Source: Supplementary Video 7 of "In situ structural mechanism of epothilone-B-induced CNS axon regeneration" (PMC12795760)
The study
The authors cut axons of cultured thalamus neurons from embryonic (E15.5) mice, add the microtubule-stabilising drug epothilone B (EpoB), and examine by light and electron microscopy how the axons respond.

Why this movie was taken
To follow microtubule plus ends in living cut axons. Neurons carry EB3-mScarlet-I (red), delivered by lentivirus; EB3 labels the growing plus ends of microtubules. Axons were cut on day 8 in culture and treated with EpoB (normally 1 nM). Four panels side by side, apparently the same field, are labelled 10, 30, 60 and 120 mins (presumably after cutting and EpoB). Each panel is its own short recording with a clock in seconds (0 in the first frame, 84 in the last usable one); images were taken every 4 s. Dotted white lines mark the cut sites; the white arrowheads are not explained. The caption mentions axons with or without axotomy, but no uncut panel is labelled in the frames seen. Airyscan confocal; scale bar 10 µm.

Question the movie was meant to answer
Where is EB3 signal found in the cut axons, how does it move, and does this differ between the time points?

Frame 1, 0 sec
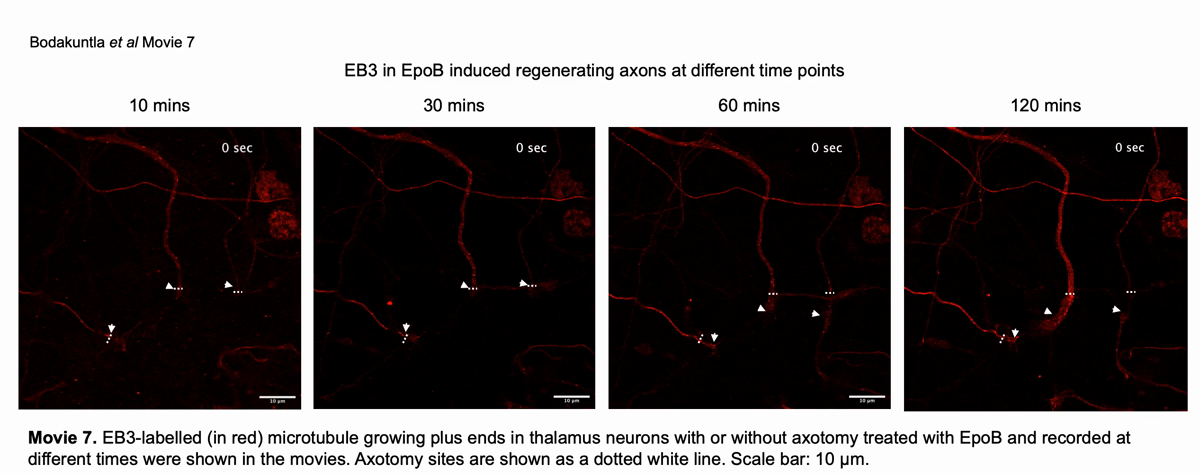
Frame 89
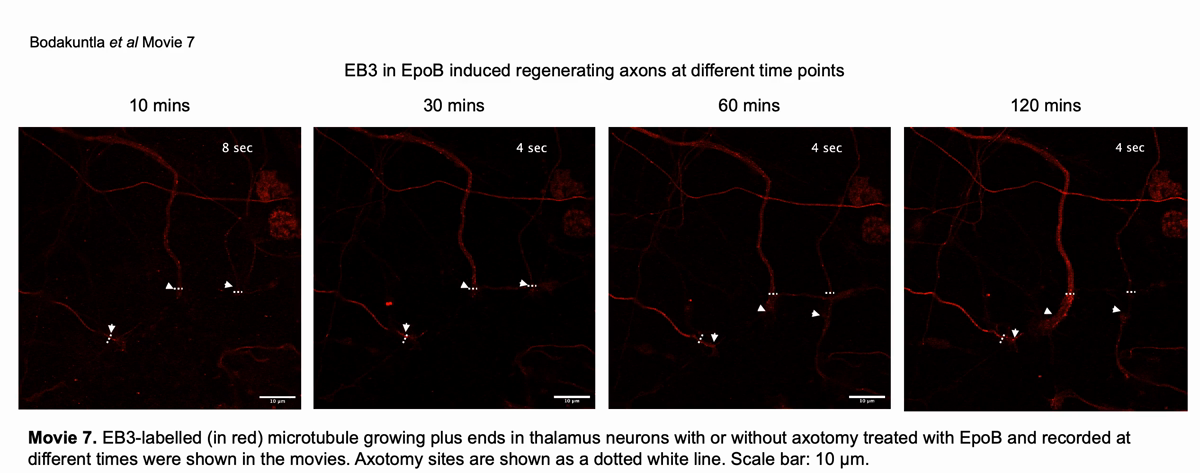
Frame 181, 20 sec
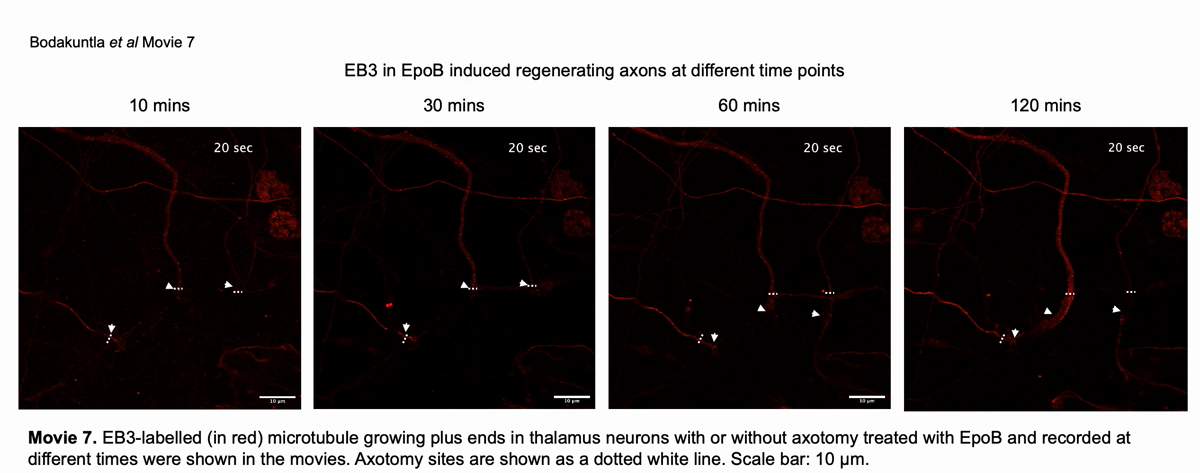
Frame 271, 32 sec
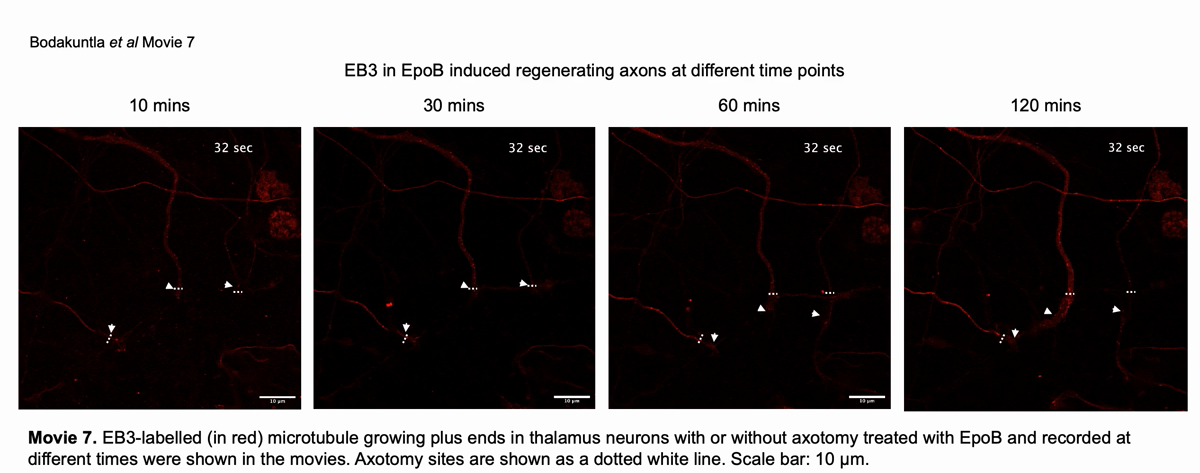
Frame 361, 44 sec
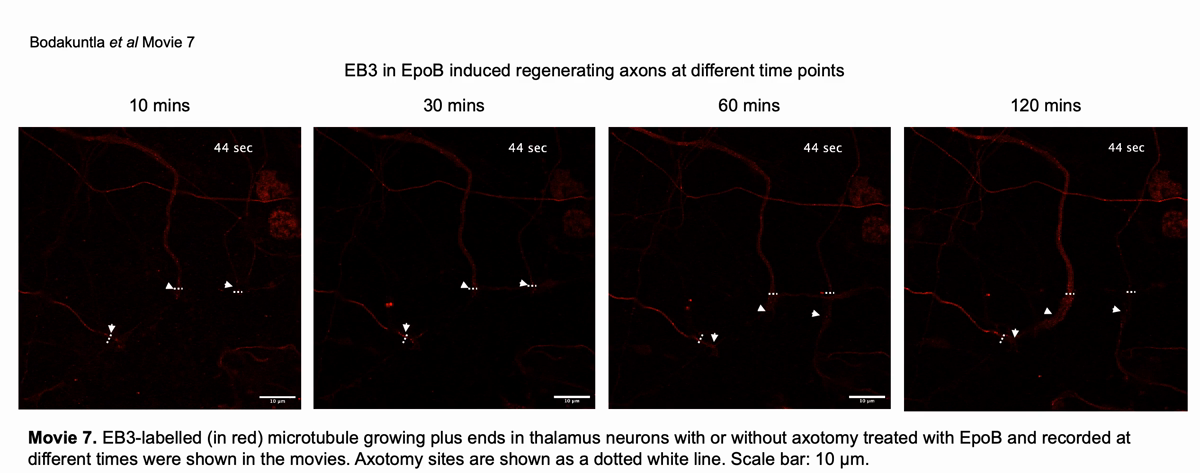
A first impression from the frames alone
Comets below the right-hand cut run toward the cut, opposite to normal axonal polarity for a regrowing stump. Earlier notes followed comets moving toward the cut at about 0.2 µm per second at 120 min, with mixed direction at 60 min. The unexplained arrowhead at 120 min points to this segment, as the others point to the thick axon's extension and the lower-left fork, so it may be marked as regrowth. If it is, its microtubules are oriented plus end toward the cell body. If not, a neighbour's process has grown into the gap. The mixed direction at 60 min would suit either a polarity change or two overlapping processes. Established: mature vertebrate axons are almost uniformly plus-end-out.

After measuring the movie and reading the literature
Comets toward a cut: probably a neighbour's process
Below one of three cuts, growing microtubule tips run back toward the cut at two hours, and the most likely but untraced reason is that a neighbouring nerve process, already pointing that way, grew into the gap.

EB3 comets show which way microtubules point. In an axon regrowing past a cut they should run outward. The first reader saw comets below the right-hand cut at 120 min running back toward it and proposed either reversed polarity or a neighbour's process.

What cannot be settled comes first. No cell was traced, and none can be: the source lies out of view, with one label and no depth. I also withdraw a point from my first draft. The thin extension running down from the cut seemed to carry outward comets, but that holds only early (z +3.8); later it reverses (z -2.7), and overall nothing is significant.

The motion itself is real, in one process at one of three cuts in one field. At 120 min it runs toward the cut at about 0.21 µm/s (z -7.0), in both halves of the recording and three of four segments; the segment next to the cut is not significant. Displaced copies of the traced paths, mostly over background, gave p<0.01 in 0 of 20, and the thick axon beyond its own cut gave outward comets. Automatic track counts at 120 min do not exceed shuffled frames. At 60 min the path leans toward the cut overall (z -2.8); an outward trend beside the cut is not significant.

Three observations favour a neighbour, at about 70%. The gap is empty at 10 and 30 min while a process already lies at the lower right. At 30 min, before bridging, comets in it run toward the bend, z -4.3 and 3 of 3 linked tracks. At 120 min a thin process from the cut and a brighter one from below are resolved side by side. The second is the key one and is fragile: without the first six images z falls to -1.6.

Reversed polarity in the stump stays at about 10%. The stump above the cut leans outward at all four times, weakest at 60 min (p 0.06).

In the passages and figures I read, the paper uses EB3 at the tip to support outward plus ends and shows stills of one axon (Extended Data Fig. 5a); Figs 2, 3 and 4 contain no EB3. The nearest paper opened reports mostly outward comets in long regenerating neurites and inward ones in short neurites. What remains new is a single example, of modest interest: in a crowded single-label culture, signal beyond a cut need not be regrowth.

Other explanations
Regrown stump with some plus ends toward the cell body, about 10%. For: an arrowhead marks this segment; the thin stump extension itself shows a late inward bias (z -2.7, last 11 images). Against: the inward direction already exists in the lower process at 30 min, before bridging, though that result is fragile; the stump above the cut leans outward at all times (z +2.4, +4.0, +1.9 [p 0.06], +4.0).

End-to-end contact or fusion with the neighbour, about 8%. For: at 60 min the signal is continuous with a dip about 11 µm below the cut. Against: two processes are resolved at 120 min.

Looping branch of the same cell, or a dendrite-like mixed process, about 8%. Cannot be excluded without tracing or markers.

Artefact, about 4%. Drift at most 0.2 px, duplicates collapsed, 0 of 20 displaced paths at p<0.01. Against complacency: strong bleaching, 22 images, faint processes.

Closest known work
Nearest: PMC12876149 (relevant passages opened). EB3-GFP in cultured regenerating adult RGC and DRG neurites: 98% anterograde in long neurites, mainly retrograde in small short ones, 0.07-0.11 µm/s. Same: EB3 direction in regrowing mammalian neurites. Differs: no cut gap with a second process.
PMC9005196 (opened): C. elegans PLM after axotomy, more retrograde comets in the proximal fragment of dyn-1 mutants. Differs: mutant worm, single identified axon.
PMC12718633, PMC9550224, PMC4739764: abstracts in search only; developmental polarity.
Left as new: one example, in one field, of inward comets beyond a cut that are probably another process. I did not find that exact case in 5 searches.

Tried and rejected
Withdrawn: outward comets in the thin stump extension (reverse in the second half). Track linking is within the shuffled null at 120 and 60 min. Early paths snapped onto the scale bar and were redone with annotations masked; signal beyond about 28 µm is ignored. At 10 min the lower-right process was too faint and covered by the bar, and the bend piece gave z -1.0, so direction before 30 min is unknown. The upper side branch gave -0.7 at 60 min and +3.3 (away from the bend) at 120 min, not used.

